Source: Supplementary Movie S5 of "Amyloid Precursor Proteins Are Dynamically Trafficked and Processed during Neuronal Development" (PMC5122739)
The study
The authors follow the amyloid precursor protein (human APP695, or its fly relative APPL) in moth and fruit fly neurons, using antibodies and fluorescent tags on both ends of the protein. Secretases can cut the protein, separating its two ends.

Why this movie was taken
It is live imaging in developing tissue, complementing work on cultured neurons. It shows photoreceptors in a cultured eye disc-brain preparation from a late third-instar Drosophila larva, with GMR-GAL4 driving double-tagged APP695 in the eye. Left panel: GFP, on the N-terminal end. Middle: mRFP, on the C-terminal end. Right: merge, GFP green and mRFP red; overlap (yellow) means both ends are in the same place, as expected for uncut protein. Older photoreceptors are toward the top, younger ones toward the bottom. Spinning disc confocal; the methods give one two-colour image every 2 s. No clock or scale bar is visible in the supplied frames.

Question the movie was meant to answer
Where are the two tagged ends of APP in developing photoreceptors, how does each behave over time, and does this depend on cell age?

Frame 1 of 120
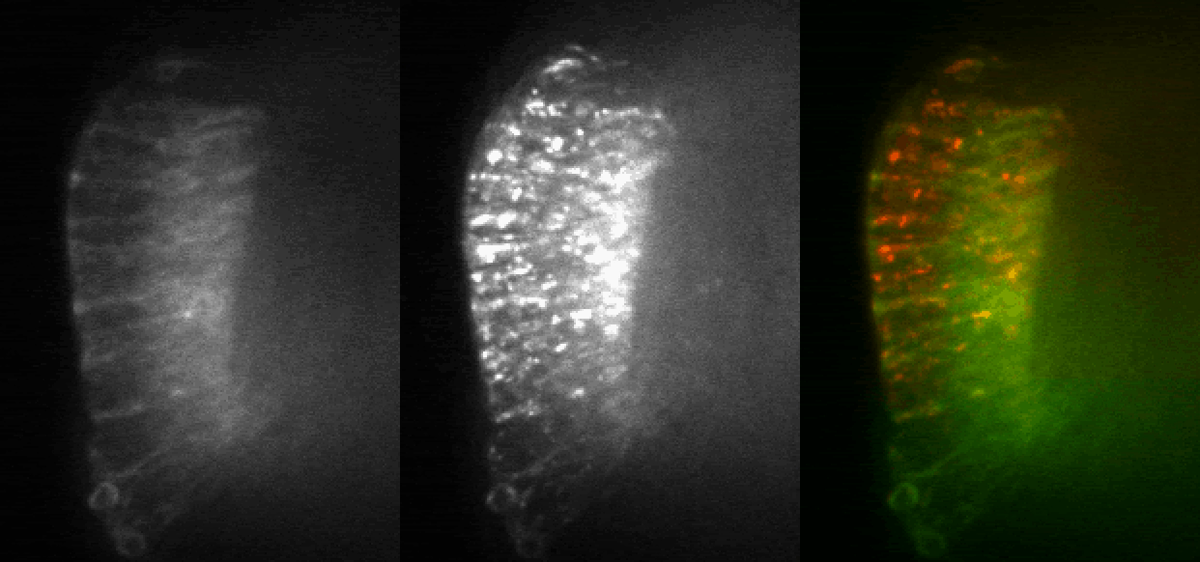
The developing eye disc is an epithelium of elongated photoreceptors and their neighbours, which GMR switches on behind the morphogenetic furrow, so cell age runs along the tissue. APP normally passes through the secretory pathway to the membrane and is carried in vesicles. Secretases can shed its ectodomain, leaving a membrane-bound C-terminal fragment to be processed further or sent to endosomes and lysosomes. With GFP on the N-terminal end and mRFP on the C-terminal end, the movie can test whether the two ends sit and move together, and whether that changes with age.

The ends are already unevenly distributed. N-terminal GFP is mostly diffuse, perhaps including vesicles too small to resolve. It fills the inner half of the epithelium, traces cell borders and brightens in spots where some borders meet the outer, probably apical, edge. C-terminal mRFP is concentrated in many bright puncta. Near the outer edge, older cells hold puncta dominated by mRFP, consistent with C-terminal fragments separated from the ectodomain. Acidic organelles could also quench GFP while sparing mRFP, so cleavage is not proven. Some deeper puncta and one long mid-aged border carry both tags, as uncut APP would. The youngest cells have few puncta. In two rounded ones GFP outlines the rim, while mRFP is fainter and, in the brighter cell, strongest in arcs on its flanks; this could be newly made APP at or near the membrane. One frame cannot show movement.

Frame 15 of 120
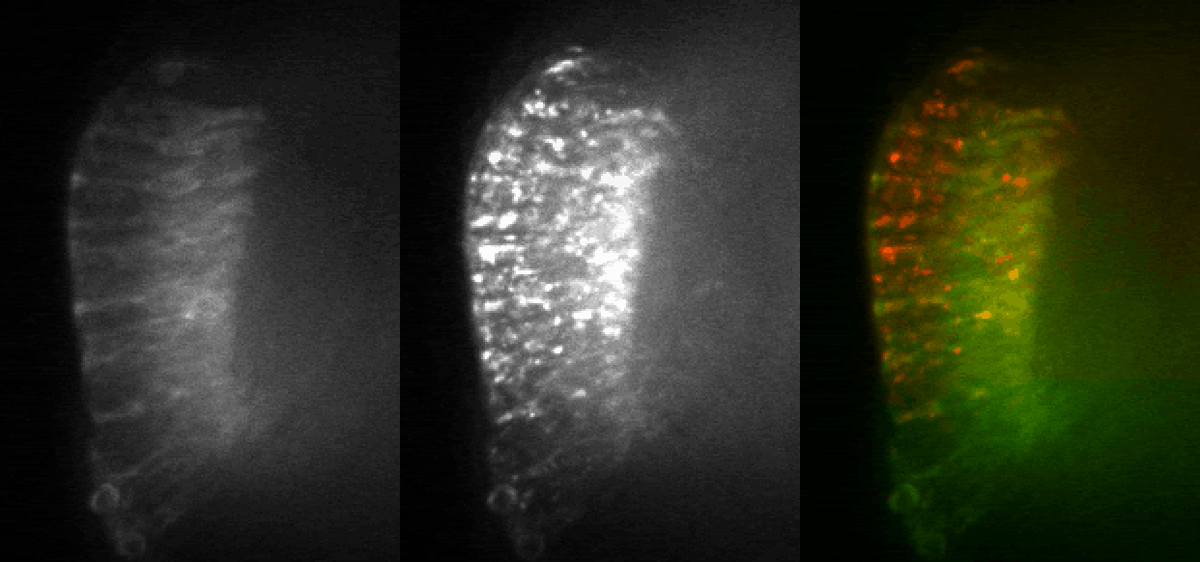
The photoreceptors keep the two ends of APP in the same separate patterns over about 14 s (each 2 s acquisition fills two movie frames), while part of the C-terminal pool moves. In older cells, the largest mRFP-rich puncta near the outer edge, including a close pair and a bright elongated one, hold their places and remain poor in GFP. Because they barely move, their colour imbalance is unlikely to come from vesicles shifting between the two exposures. They are probably relatively anchored compartments, such as endosomes or lysosomes holding C-terminal fragments, although acid quenching of GFP remains possible.

Smaller mRFP puncta do travel. The clearest is a body that slides outward along the mid-aged border that carries both tags, toward its apical end. A handful of others shift along the cells' long axis, mostly outward, which fits slow or intermittent transport on apical-basal microtubules. N-terminal GFP stays diffuse along cell borders without following them, and the youngest cells, including the two rimmed ones, show no clear change.

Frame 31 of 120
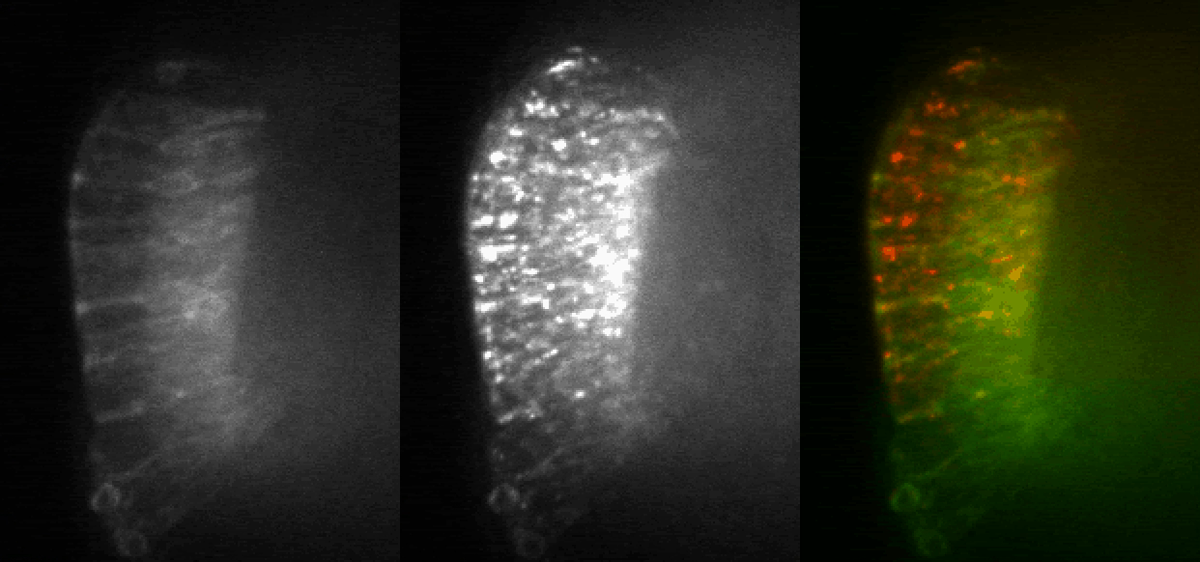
The photoreceptors keep the two ends of APP sorted as before, so over half a minute in total the pattern looks like a maintained balance of supply, cleavage and removal rather than a passing wave. In older cells, the large mRFP-rich puncta near the outer edge, including the close pair, stay in place and do not visibly gain GFP. This fits long-lived endosomes or lysosomes.

The mobile C-terminal puncta shift mainly along the cells' long axis, the arrangement expected if vesicles ride apical-basal microtubules, and they go both ways. In mid-aged tissue a bright body moves steadily outward from the deep region. The body on the two-tag border reaches the apical end and joins a compartment already there, while other puncta move inward. Most of the population stays put. N-terminal GFP forms no comparable moving puncta and stays along cell borders, fitting membrane-bound APP, shed ectodomain held between cells, or vesicles too small to resolve. The youngest cells remain nearly free of puncta, and both rimmed cells are still visible.

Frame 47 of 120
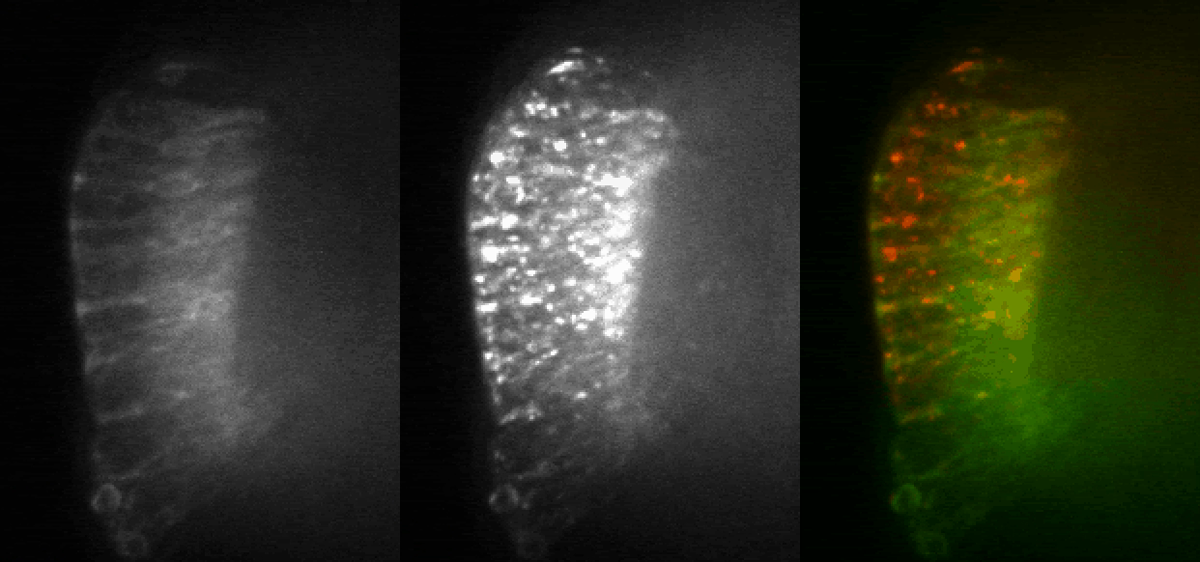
The older photoreceptors keep their large C-terminal compartments anchored near the outer edge, with only slight remodelling. The close pair holds its place as two separate bodies. The mRFP-rich body just below it, drawn out along the cell axis, still has its inward tail at the end of the interval, with a bead at the tip. Probably this is an endosome or lysosome with a tubule, or a row of vesicles in line with it. It remains poor in GFP, so nothing here shows a return of the N-terminal end.

Smaller C-terminal puncta continue to shift along the cells' long axis, more of them inward than outward in this interval. The mid-aged body that was moving outward slows and stops, as expected if transport is intermittent. In the inner half, the dense C-terminal clusters redistribute more than the outer ones, consistent with busier vesicle traffic there, but crowding hides many paths. The broader overlap there may reflect diffuse signal from both tags, and does not by itself prove more uncut APP. N-terminal GFP keeps its diffuse border pattern, and the youngest cells stay puncta-poor.

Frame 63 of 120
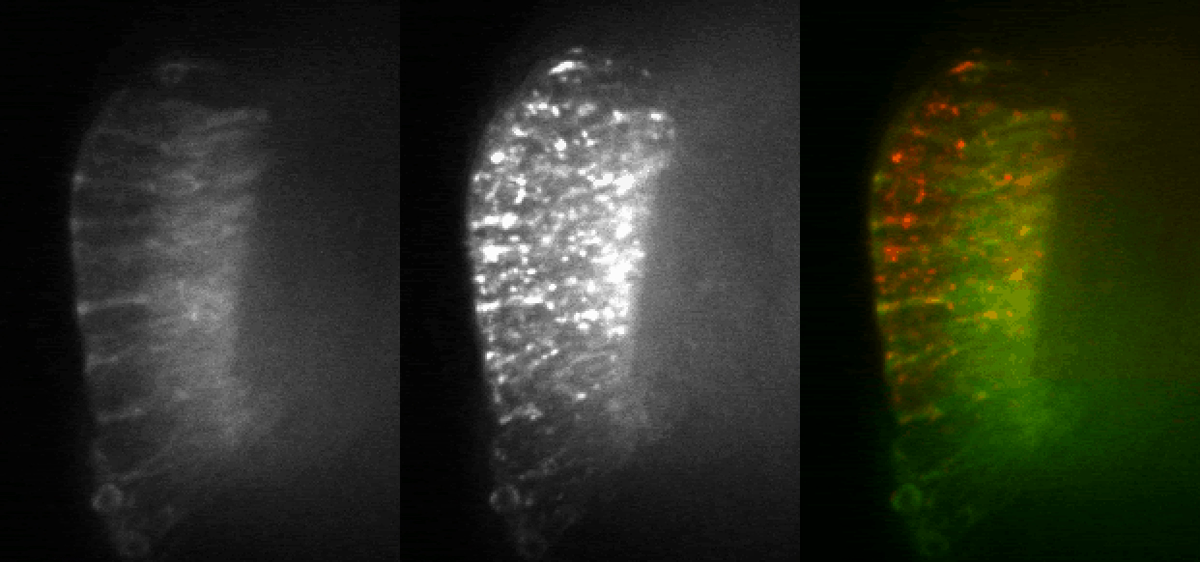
The older photoreceptors keep remodelling their C-terminal compartments in place. Among the outer mRFP-rich bodies, a short curved one persists beside a separate punctum, and the two come closer by the end. The body just below the close pair thins its inward tail, leaving a more compact core. Such changes without travel fit endosomes or lysosomes retracting tubules, docking or exchanging membrane, though overlapping vesicles could mimic them. They still lack clear GFP.

The mid-aged border that already carried both ends becomes more distinct, mainly in GFP, with mRFP bodies lying along it. This suggests some uncut APP, or fragments of both kinds, at or beside the membrane; a slight focus shift could also sharpen the border.

A small mRFP punctum leaves the deep cluster of the older cells from about the last third of the interval and heads outward, while others shift both ways along the cell axis. It probably rides microtubules, and shows that part of the C-terminal pool can be exchanged between the inner and outer halves. The youngest cells remain puncta-poor, so the age difference persists.

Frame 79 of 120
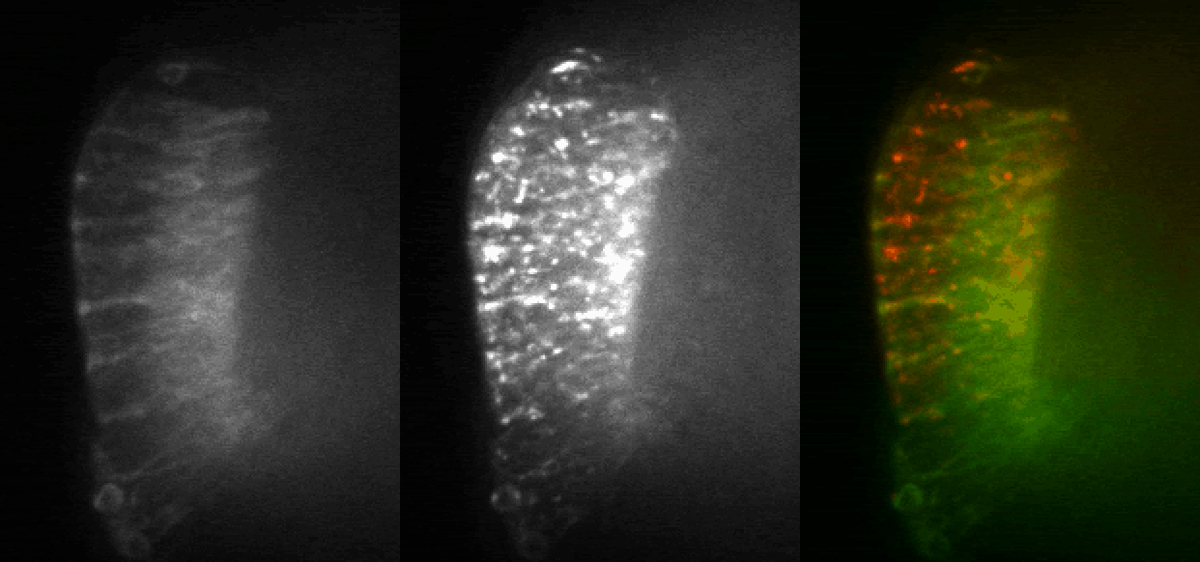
The older photoreceptors bring C-terminal compartments together. Near the outer edge, the close pair, until now separate, becomes joined by a bridge of mRFP early in the interval and then lies as one continuous bar along the cell axis. Endosomes or lysosomes docking or fusing would look like this, though vesicles filling the gap would too. The curved mRFP body beside it joins its neighbouring punctum and straightens into a short rod without leaving its place, while the body below the pair is now compact. All remain poor in GFP.

Deep in the older cells, a cluster opens by mid-interval into a cup, with one bright mRFP body on one side and an arc on the other around a darker centre. It has no GFP peak of its own, so separation of the ends is probably not confined to the outer edge, although acid quenching of GFP could look the same. The mRFP punctum that left the deep cluster continues outward and then stalls; in about 20 s it has crossed roughly a seventh of the tissue depth.

N-terminal GFP keeps its diffuse pattern, and the mid-aged border, still carrying both ends, grows brighter. The flat overlap patch deep in the merge has no counterpart in either channel, so it is not evidence of more uncut APP. The youngest cells remain puncta-poor.

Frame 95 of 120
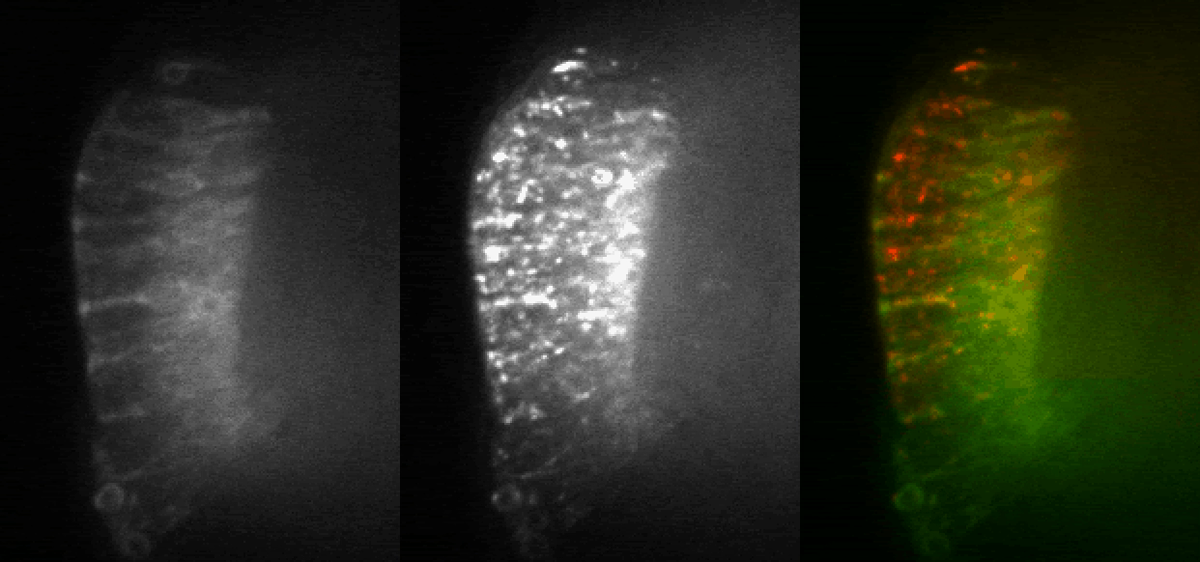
The photoreceptors continue to remodel their C-terminal compartments in place, most clearly in the mRFP-rich cup deep in the older cells. The cup closes by mid-interval into a ring with a darker centre, which stays put to the end. An enlarged endosome or lysosome carrying C-terminal fragments in its limiting membrane would look like this, perhaps after docking or fusion. Small vesicles clustered around a gap, or a slight focus change, could also make a ring, so fusion is not shown.

Near the outer edge, the mRFP rod and its large neighbours hold their places and still show no clear GFP, fitting tethered compartments. The isolated rounded body further in becomes smaller, through membrane loss or drift from focus.

The mid-aged border changes more than before. Its mRFP body leaves the apical end, where it had been parked, and extends inward, so C-terminal cargo can run both ways along one border while the GFP line stays in place and brightens. Part of the mRFP there is therefore probably in mobile compartments rather than in the membrane. N-terminal GFP remains diffuse and the youngest cells puncta-poor. The mRFP rim of the fainter rounded cell has nearly faded, perhaps through bleaching or drift from focus.

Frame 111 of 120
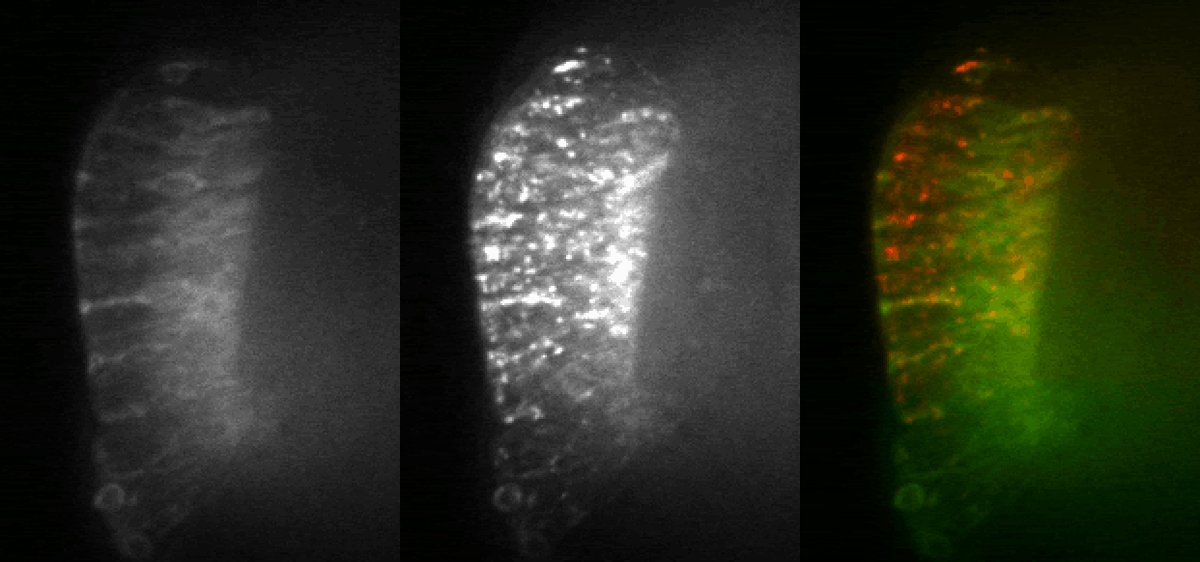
The oldest photoreceptors keep the deep mRFP ring in place for much of the interval, then it flattens into a bright oval with only a thin cleft by the end. It does not lose its mRFP, so the compartment has not dispersed. It may be collapsing, turning or tubulating, or a cluster of vesicles may be closing up; a change of focal plane through a hollow body would look similar. A slanted mRFP band beside it and a faint curved outline at the inner end of these cells sharpen over the same period, so a small focus shift is possible. The band probably marks basal membranes or photoreceptor axons gathering toward the optic stalk, which would place C-terminal APP along the exit route. A broader GFP stripe runs partly beside it, so the two ends are close but not clearly in the same structure.

Traffic still goes both ways along the cells. The small punctum that earlier ran outward from the deep cluster now turns back inward, as a vesicle switching between opposing motors would, while several puncta in the oldest cells drift outward. On the mid-aged border the mRFP body extends further inward until it meets the inner cluster, forming an almost continuous streak over a GFP line that is brighter than at the start. Near the outer edge, the rod shortens and dims somewhat while its larger neighbours stay put, still without clear GFP. The youngest cells remain puncta-poor, so the age difference holds.

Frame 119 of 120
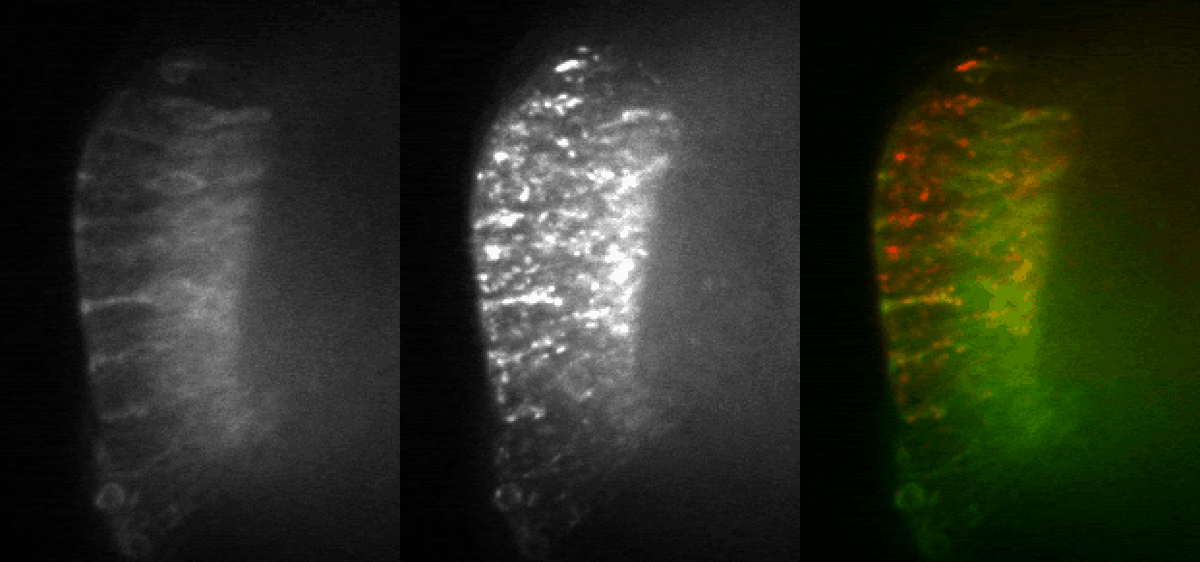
The oldest photoreceptors rearrange C-terminal APP at their inner ends: a row of separate mRFP beads blends into a more continuous streak, beside a line of N-terminal GFP. Both ends therefore probably lie along a membrane or process there, with C-terminal vesicles spreading or moving along it, although a small focus shift could also join the beads. The slanted mRFP band persists but softens, so it is a lasting structure; its identity as axons remains a guess.

Near the outer edge, one small mRFP body lengthens and bends in place, while its larger neighbours stay put without clear GFP. The mid-aged border keeps both ends, and the youngest cells stay puncta-poor.

Over the whole movie, then, older cells hold separate, dynamic C-terminal compartments against a steadier N-terminal pool. This fits cleavage and sorting that increase with age, but acid quenching of GFP and longer GMR-driven expression in older cells could contribute.

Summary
Photoreceptors normally send APP through the secretory pathway to the membrane, where secretases can release its ectodomain and the C-terminal fragment can go on to endosomes and lysosomes. Over the whole movie, about 2 minutes because each 2 s acquisition fills two frames, the N-terminal and C-terminal ends keep largely different distributions. N-terminal GFP stays diffuse and along cell borders, while C-terminal mRFP collects in puncta. In older cells, large mRFP-rich compartments near the outer edge stay put without clear GFP, while a minority of puncta travel along the cells' long axis in both directions (frames 1–47, about 0–46 s).

From frames 47 to 79 (about 46–78 s), one outer compartment loses its tail, a close pair becomes joined into one bar and a curved body straightens. A small punctum runs outward from the deep cluster, stalls, and later turns back. A deep mRFP cup closes into a ring by about frame 91 (90 s) and flattens by frame 111 (110 s) while staying bright. On one mid-aged border, an mRFP body moves out to the apical end by about frame 21 (20 s), waits there and extends inward from about frame 77. At the end, mRFP beads at the inner ends of the oldest cells blend into a streak. The youngest cells stay puncta-poor. This looks like a maintained sorting pattern with local membrane remodelling and slow two-way traffic, though focus changes and display saturation may contribute to some shapes.

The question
The movie answers much of it. The two ends are largely separate in older photoreceptors: C-terminal mRFP fills puncta, while N-terminal GFP is mainly diffuse and at borders (frames 1, 31, 63, 95 and 119). They coincide in some deep puncta and along a mid-aged border from the first frame, and both mark the rims of two rounded young cells, though mRFP forms only arcs there and fades. In older cells, about one in ten mRFP puncta sits on a clear GFP peak, against more than half of the few in the youngest cells. C-terminal structures change more than the N-terminal pattern. Of 278 mRFP puncta followed for at least 24 s, most stay within about 5% of the tissue depth; 18 move further inward and 14 outward, so there is traffic both ways without a clear net direction. N-terminal vesicles too small to resolve could move unseen within the diffuse GFP. Puncta, and mRFP relative to GFP in the outer half, both increase with cell age. That fits more cleavage and sorting in older cells, but acid quenching of GFP and longer GMR-driven expression are not excluded.

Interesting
1. The deep mRFP ring in older cells (closed by about frame 91, flattened by 111) could be an enlarged endosome or lysosome with C-terminal fragments in its limiting membrane. Confidence is low, because clustered vesicles and focus drift would look similar. Fast z-stacks with Rab7 or Lamp1 markers would test it, and an acid-resistant N-terminal tag would test quenching.

2. One mid-aged border carries both ends from the start, and its GFP contrast grows by about 60% while mRFP bodies move along it both ways. It could be a local membrane pool of APP or shed ectodomain at a cell contact, beside a track for C-terminal vesicles. I am confident that both tags lie along it, but unsure that APP is uncut, and focus drift could raise the contrast. A membrane marker, surface labelling and FRET between the tags, with and without secretase inhibitors, would help.

3. The rounded cells at the young edge carry GFP around their rims and few puncta throughout. They might be mitotic cells with little endocytic sorting, or dying cells. Confidence is low, and a similar GFP-rimmed profile, with strong mRFP on one side, lies beyond the oldest cells. Phospho-histone H3, caspase staining and longer imaging would distinguish these.

